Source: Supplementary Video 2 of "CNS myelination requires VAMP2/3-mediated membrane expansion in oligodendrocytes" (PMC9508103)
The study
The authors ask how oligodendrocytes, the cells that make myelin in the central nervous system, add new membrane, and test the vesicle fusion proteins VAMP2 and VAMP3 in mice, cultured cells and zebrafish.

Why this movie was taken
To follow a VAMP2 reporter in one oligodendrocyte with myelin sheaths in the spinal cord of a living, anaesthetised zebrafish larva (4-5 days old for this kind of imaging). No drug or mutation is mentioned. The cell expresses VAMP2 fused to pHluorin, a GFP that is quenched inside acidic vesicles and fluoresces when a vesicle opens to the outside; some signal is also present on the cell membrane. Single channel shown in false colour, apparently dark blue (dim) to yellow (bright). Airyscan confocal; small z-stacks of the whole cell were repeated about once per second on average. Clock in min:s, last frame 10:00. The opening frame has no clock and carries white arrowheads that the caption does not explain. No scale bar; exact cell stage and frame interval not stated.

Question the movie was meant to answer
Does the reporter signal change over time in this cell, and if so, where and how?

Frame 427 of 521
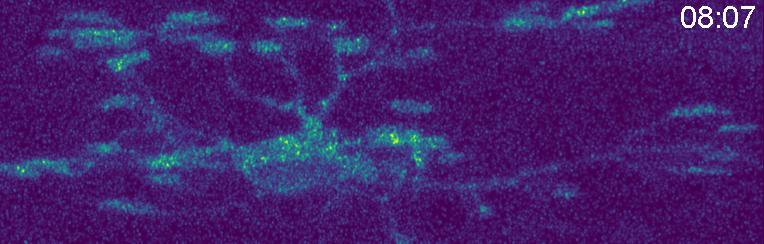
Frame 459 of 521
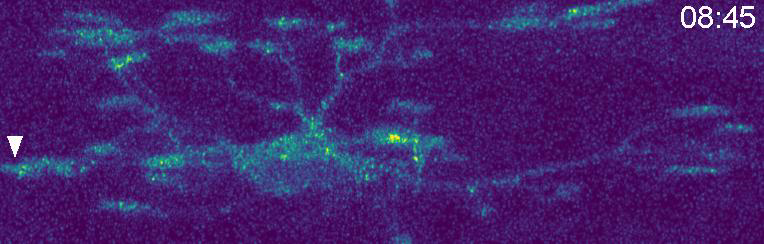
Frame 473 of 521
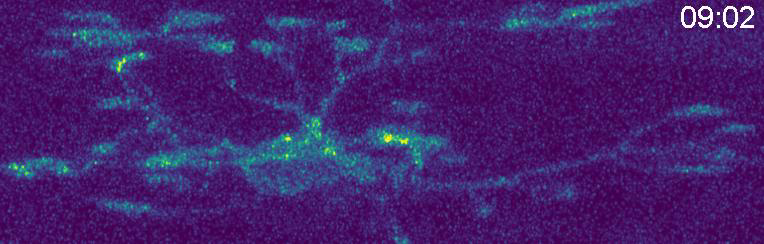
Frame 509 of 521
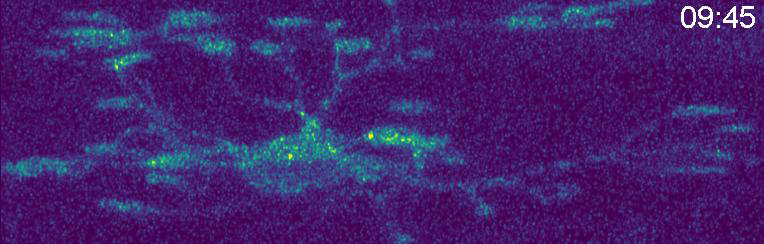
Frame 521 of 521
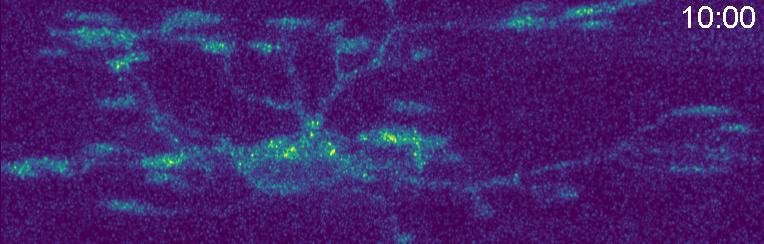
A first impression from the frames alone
A bright VAMP2 patch condenses, drifts toward the cell body, then speeds up and reaches the sheath end. Seen: a patch recurring since about 06:50 grows brighter, drifts slowly toward the soma for over two minutes, moves faster after about 09:36, and lies at the soma-facing end at 09:45 and just beyond it, weaker, near 10:00. Known: just-retrieved or neutral compartments keep pHluorin bright, whereas acidic ones go dark. Inference: this could be retrieval from a sheath back to the soma, with the speed change marking attachment to a motor or escape from a narrow cytoplasmic channel. Its visibility for about three minutes would imply unusually slow acidification. A membrane cluster or a travelling bulge of cytoplasm would look alike.

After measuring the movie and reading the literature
Bright VAMP2 spot leaves a myelin sheath
In one living fish larva, one compact spot of the membrane-fusion protein VAMP2 crept along a young myelin sheath, sped up about five-fold, and moved just past the sheath's end towards the cell body, without the film showing what the spot is or whether it arrived.

The movement is real, but it is one event in one cell. In the large sheath beside the cell body, a compact VAMP2-pHluorin spot becomes distinct around frame 411, pauses for about 30 s, drifts towards the soma, then speeds up at frame 496 (bootstrap 493-498) from 17 to 81 nm/s. It ends just past the sheath's soma-facing end, weaker. The kymograph shows one continuous track and shuffled frames do not reproduce its order. Registration shifts are too small to cause it. Of 58 persistent spots in this movie, 7 moved more than 8 px and only this one was followed past a sheath end.

The tests that would name the spot cannot be run: there is no endosome, microtubule, membrane or cytoplasm label, no acid or ammonium pulse and no raw z-stack. Its identity and the cause of the speed change are therefore untested.

My best reading, at about 60%, is a discrete non-acidic VAMP2 compartment carried through the sheath's cytoplasmic space. It stays compact while travelling about 3.5 um (scale inferred). The authors' arrowed exocytosis spot behaves differently: it stays put, and as it fades its neighbour brightens from 68 to 79 while another sheath does not change. That comparison is one event, and the neighbour had already been rising.

Several measurements limit the claim. Before frame 410 the object's history is uncertain, and a merger of two spots is not supported. As the spot leaves, the exit zone gains only about 57% of what the sheath body loses, and the body stays brighter than at frame 381. The sheath is 1-4 px wider at the spot, so a small bulge is possible (all). Soma spots brighten as well. Because surface reporter was bleached at the start, late bright structures may be formerly quenched protein, which needs no retrieval. Two of the 7 moving spots went away from the soma. Retrieval from sheath to soma therefore gets about 20%, and no acidification rate can be drawn.

The paper does not describe this event; its Methods exclude events with significant motion. Fig. 2d shows this cell but boxes other events; Fig. 7 draws only exocytosis; Supplementary Fig. 5 concerns cultured cells; Supplementary Tables 2-3 count events. The nearest known work tracks peroxisomes through mouse myelin spaces, with pauses and return towards the cell body (PMC13533835). What remains new is a single VAMP2 spot passing the end of a nascent sheath in a living fish, not found elsewhere in ten searches.

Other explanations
1) Neutral secretory, recycling or degradative carrier that was not retrieved from this sheath: ~40%, overlapping the best explanation. For: the surface baseline was bleached on purpose, so formerly quenched, spared protein may dominate bright late structures (inference); soma spots brighten too. Against: nothing decisive.
2) Surface membrane cluster or fold carried along: ~15%. For: reporter cannot tell surface from neutral lumen. Against: stays compact.
3) Travelling cytoplasmic bulge or sheath-end remodelling: ~17%. For: 1-4 px extra width, edge shift ~2.5 px, sheath signal up ~31%. Against: brightness rises several-fold with little outline change, though a brighter spot alone would also look wider at a fixed level; the spot separates from the sheath body.
4) Spot in a different, overlapping process of the same cell: ~5%; a projection cannot exclude it.
5) Sequential separate flashes: ~2%; against, continuous single-frame track.
6) Drift, focus or display artefact: ~1% for the movement; a focus change could still affect brightness.
Motor attachment or escape from a narrow channel as cause of the speed-up: both untested.

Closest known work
Nearest: PMC13533835 (opened in part): microtubule-dependent peroxisome transport in mouse myelin cytoplasmic spaces; 16% moved >=3 um in 10 min, with pauses and reversals, one travelling back towards the cell body. Same: spot-like travel with pauses inside sheaths. Left as new: a VAMP2-reporter spot, in a nascent fish sheath in vivo, passing its end (n=1).
PMC9508103 (source, opened): same reporter and cell; scored stationary exocytosis, excluded moving events.
PMC3880936 (opened in part): reviews endocytic recycling of myelin proteins and VAMP3 in recycling endosomes; no tracked sheath exit in passages read.
PMC6739339 (opened in part): exocytosis reporters near fish sheaths; endocytosed pHluorin is quenched again unless reacidification is blocked.

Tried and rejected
Drift or repeated frames and separate flashes: rejected. General bleach-correction gain: too small for a several-fold rise, since one neighbouring sheath rises 9%, but soma spots also brighten. Merging of two early spots: not supported. Signal balance at exit: only partial. Corrections to my first version: control sheath regions reach 37, not below 35; the exocytosis comparison '56 to 80' mixed an earlier rise with the later one, and the fall-linked rise is 68 to 79. The open-window centroid tracker cut corners in the fast phase, so it is not used for speed. Gaussian fits before ~410 hit limits. Video 1 linking followed cell edges; not used as a negative.

